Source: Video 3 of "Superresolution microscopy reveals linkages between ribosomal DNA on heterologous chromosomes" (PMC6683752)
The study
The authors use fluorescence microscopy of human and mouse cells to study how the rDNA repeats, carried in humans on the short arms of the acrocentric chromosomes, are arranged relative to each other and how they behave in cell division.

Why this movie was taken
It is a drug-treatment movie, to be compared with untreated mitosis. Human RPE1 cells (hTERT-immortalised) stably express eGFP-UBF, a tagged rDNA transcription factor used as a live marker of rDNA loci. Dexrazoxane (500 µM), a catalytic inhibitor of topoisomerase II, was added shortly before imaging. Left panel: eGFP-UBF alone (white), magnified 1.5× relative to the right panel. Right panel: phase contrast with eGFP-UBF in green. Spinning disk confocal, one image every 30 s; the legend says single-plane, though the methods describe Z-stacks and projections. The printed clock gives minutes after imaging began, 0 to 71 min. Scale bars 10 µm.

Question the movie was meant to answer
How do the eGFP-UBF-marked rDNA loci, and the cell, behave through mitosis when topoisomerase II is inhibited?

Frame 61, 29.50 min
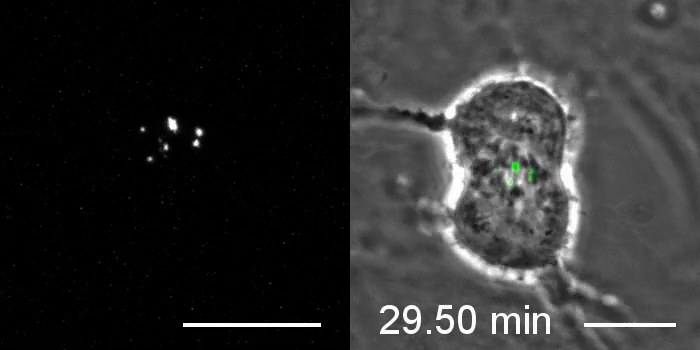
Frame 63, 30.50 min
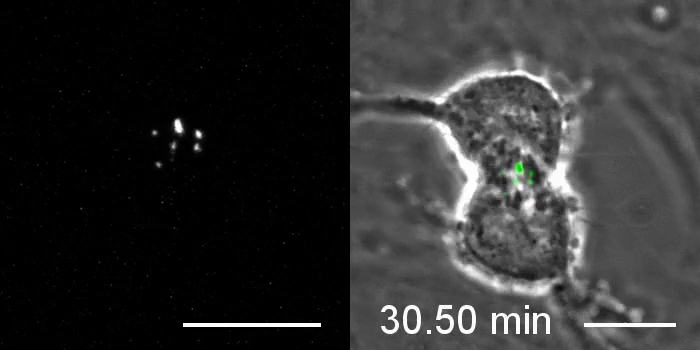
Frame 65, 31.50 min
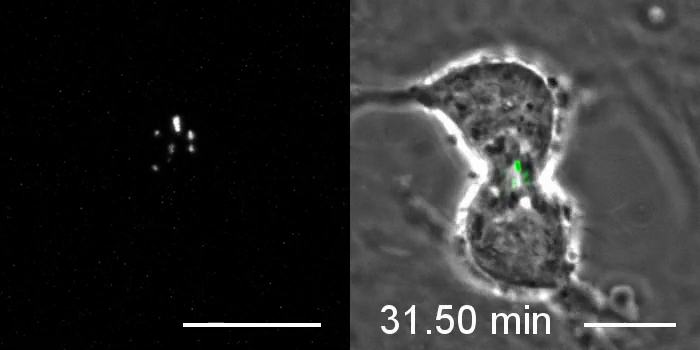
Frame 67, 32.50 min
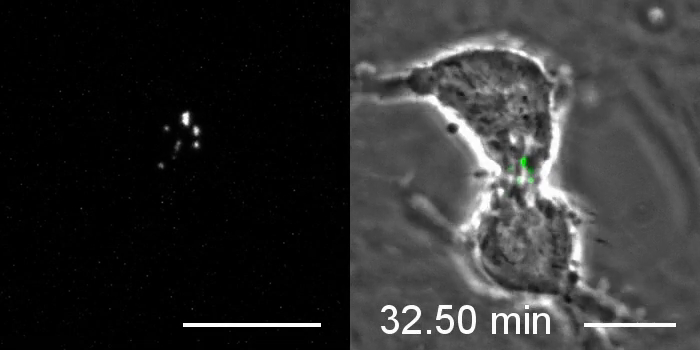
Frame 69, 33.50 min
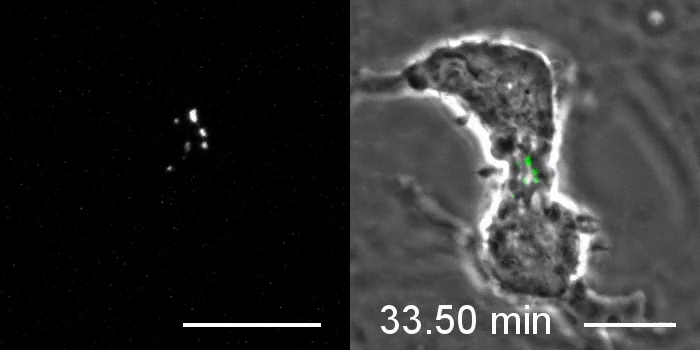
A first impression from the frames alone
RDNA trails the chromosome masses although short-arm rDNA should travel close to its centromere. From 30.5 to 33.5 min the dark bodies lie about 4–6 µm apart on either side of the waist, while rDNA stays between them, mostly separated by about 1–3 µm along the axis. Human rDNA lies on acrocentric short arms near the centromere, so generic arm entanglement should leave distal long arms trailing and carry rDNA forward. Inference: either whole acrocentrics, including their kinetochores, are held back, or pericentromeric and short-arm DNA is stretched over micrometres. The two predict different centromere positions, so this is sharper than 'segregation is late'.

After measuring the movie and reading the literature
RDNA stays in the waist as chromosomes part
In one human cell dividing with topoisomerase II blocked, the rDNA stays in the closing waist for several minutes while dark, chromosome-like clumps move apart on either side; the paper already reports this trapping in fixed cells stained for DNA and centromeres.

The deciding test is missing: the movie labels neither DNA nor centromeres, so it cannot say whether acrocentric centromeres are held back or short arms are stretched. What follows rests on one dexrazoxane-treated cell, one ICRF-193 cell and one untreated cell.

In the dexrazoxane cell rDNA lags. With phase-dark, chromosome-like bodies 3.0-4.0 µm apart across the waist, the two UBF groups are 1.2-1.4 µm apart; in the untreated cell at a similar stage they are 1.9-3.1 µm apart. Later, at about 6 µm, the figures are 2.0-2.6 against 4.3-5.7 µm. The UBF span grows slowly, from 2.4 to 5.4 µm over frames 61-79.

Several measurements narrow this. Untreated rDNA also trails by about 1 µm for the first 1-1.5 min of anaphase, so only the excess lag is associated with the drug. The brightest focus touches the upper body, and in frames 62-63 dark material lies among the rDNA, so this is a chromatin bridge rather than rDNA in an empty gap. After frame 66 body separation depends on the measuring band. The ICRF-193 cell does not repeat the geometry: its dark plate stays with the rDNA and the furrow cuts beside it. This count, 1 of 2 drug cells, favours general non-disjunction more than the first reader allowed.

The first reader's geometry is sound: rDNA lies on short arms between centromere and telomere, so tangled long arms alone should not hold it back. The source paper covers most of the point. It says rDNA 'tended to be trapped in the cleavage furrow' while segregation was generally compromised, and Fig. S5B uses stills of this movie. Fig. S5C shows rDNA in a DNA-positive bridge in 4 of 4 printed dexrazoxane cells, with CenB foci at the neck in about 3 of 4 by eye and many in the lobes. This leans towards some centromeres being held back, but the cells were selected and the chromosomes unidentified. DNA in the bridge also partly meets the reader's own refutation. Bridge kinetochores whose fibres shorten little are known elsewhere.

The legend's 'complete lack of rDNA segregation' is too strong for this cell: by frames 80-92 UBF has split into two groups of nearly equal intensity.

Verdict: a real lag in one cell, in essence already reported. The centromere-to-rDNA distance under the drug remains unmeasured here and in what I read of the paper.

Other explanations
1. Global non-disjunction, rDNA not selectively late (27%). For: Video 2's dark plate stays with the rDNA; bridges are broadly DAPI-positive; dark material crosses the gap; paper says segregation was 'generally compromised'. Against: dark bodies move clear of most rDNA in Video 3.
2. Short-arm or pericentromeric DNA stretched, kinetochores gone ahead (20%). For: foci lengthen along the axis in frames 71-79; long rDNA filaments in the mitosis after washout, Fig. 9D. Against: CenB at the neck in about 3 of 4 printed cells, by eye. Both could hold for different chromosomes.
3. Projection or focus artefact (3%). The Fig. S5B legend says UBF is a maximum projection over one best phase plane; this weakens micrometre offsets but does not explain the slow split, which is measured in UBF alone.

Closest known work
PMC6683752 (source, passages opened) is nearest: same cell, and rDNA trapped at the furrow with fixed CenB/DNA images. Left over: the live lag measured against an untreated cell, and the unmeasured centromere-to-rDNA distance.
PMC4686863 (passages opened): PICH and Topo II at rDNA and ultrafine bridges; non-disjunction under ICRF-193 in PICH-/- cells (abstract). No live lag of UBF against chromosomes in the passages read.
PMC6316547 (passages opened): review of rDNA ultrafine bridges in chicken DT40 cells.
PMC4718638 (passages opened): bridge kinetochores stay attached but their k-fibres shorten little or lengthen; a general mechanism for held-back centromeres, without rDNA or Topo II drugs.
PMC7276528 (passages opened): Topo IIα inhibition raises ultrafine bridges; rDNA mentioned as one source.
PMC3338505 (abstract only): centromere disjunction with BLM, PICH and Topo IIα.
A human rDNA-anaphase-resolution paper recalled from memory was not found, so prior work may be closer than listed.

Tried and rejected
My earlier statement that untreated rDNA and dark plates match throughout anaphase: withdrawn; rDNA trails by about 1.0-1.3 µm at frames 77-79 and matches from about frame 80. Late dark-body separation as one number: rejected, it changes with band width. Unequal rDNA inheritance from 2 upper versus 5 lower foci: rejected, the intensity share is 0.49-0.56. Video 2 as a repeat: rejected; UBF spread stays about 0.3 µm SD in frames 82-95 while the plate stays with it and the furrow passes to one side, and it splits only after about frame 115.

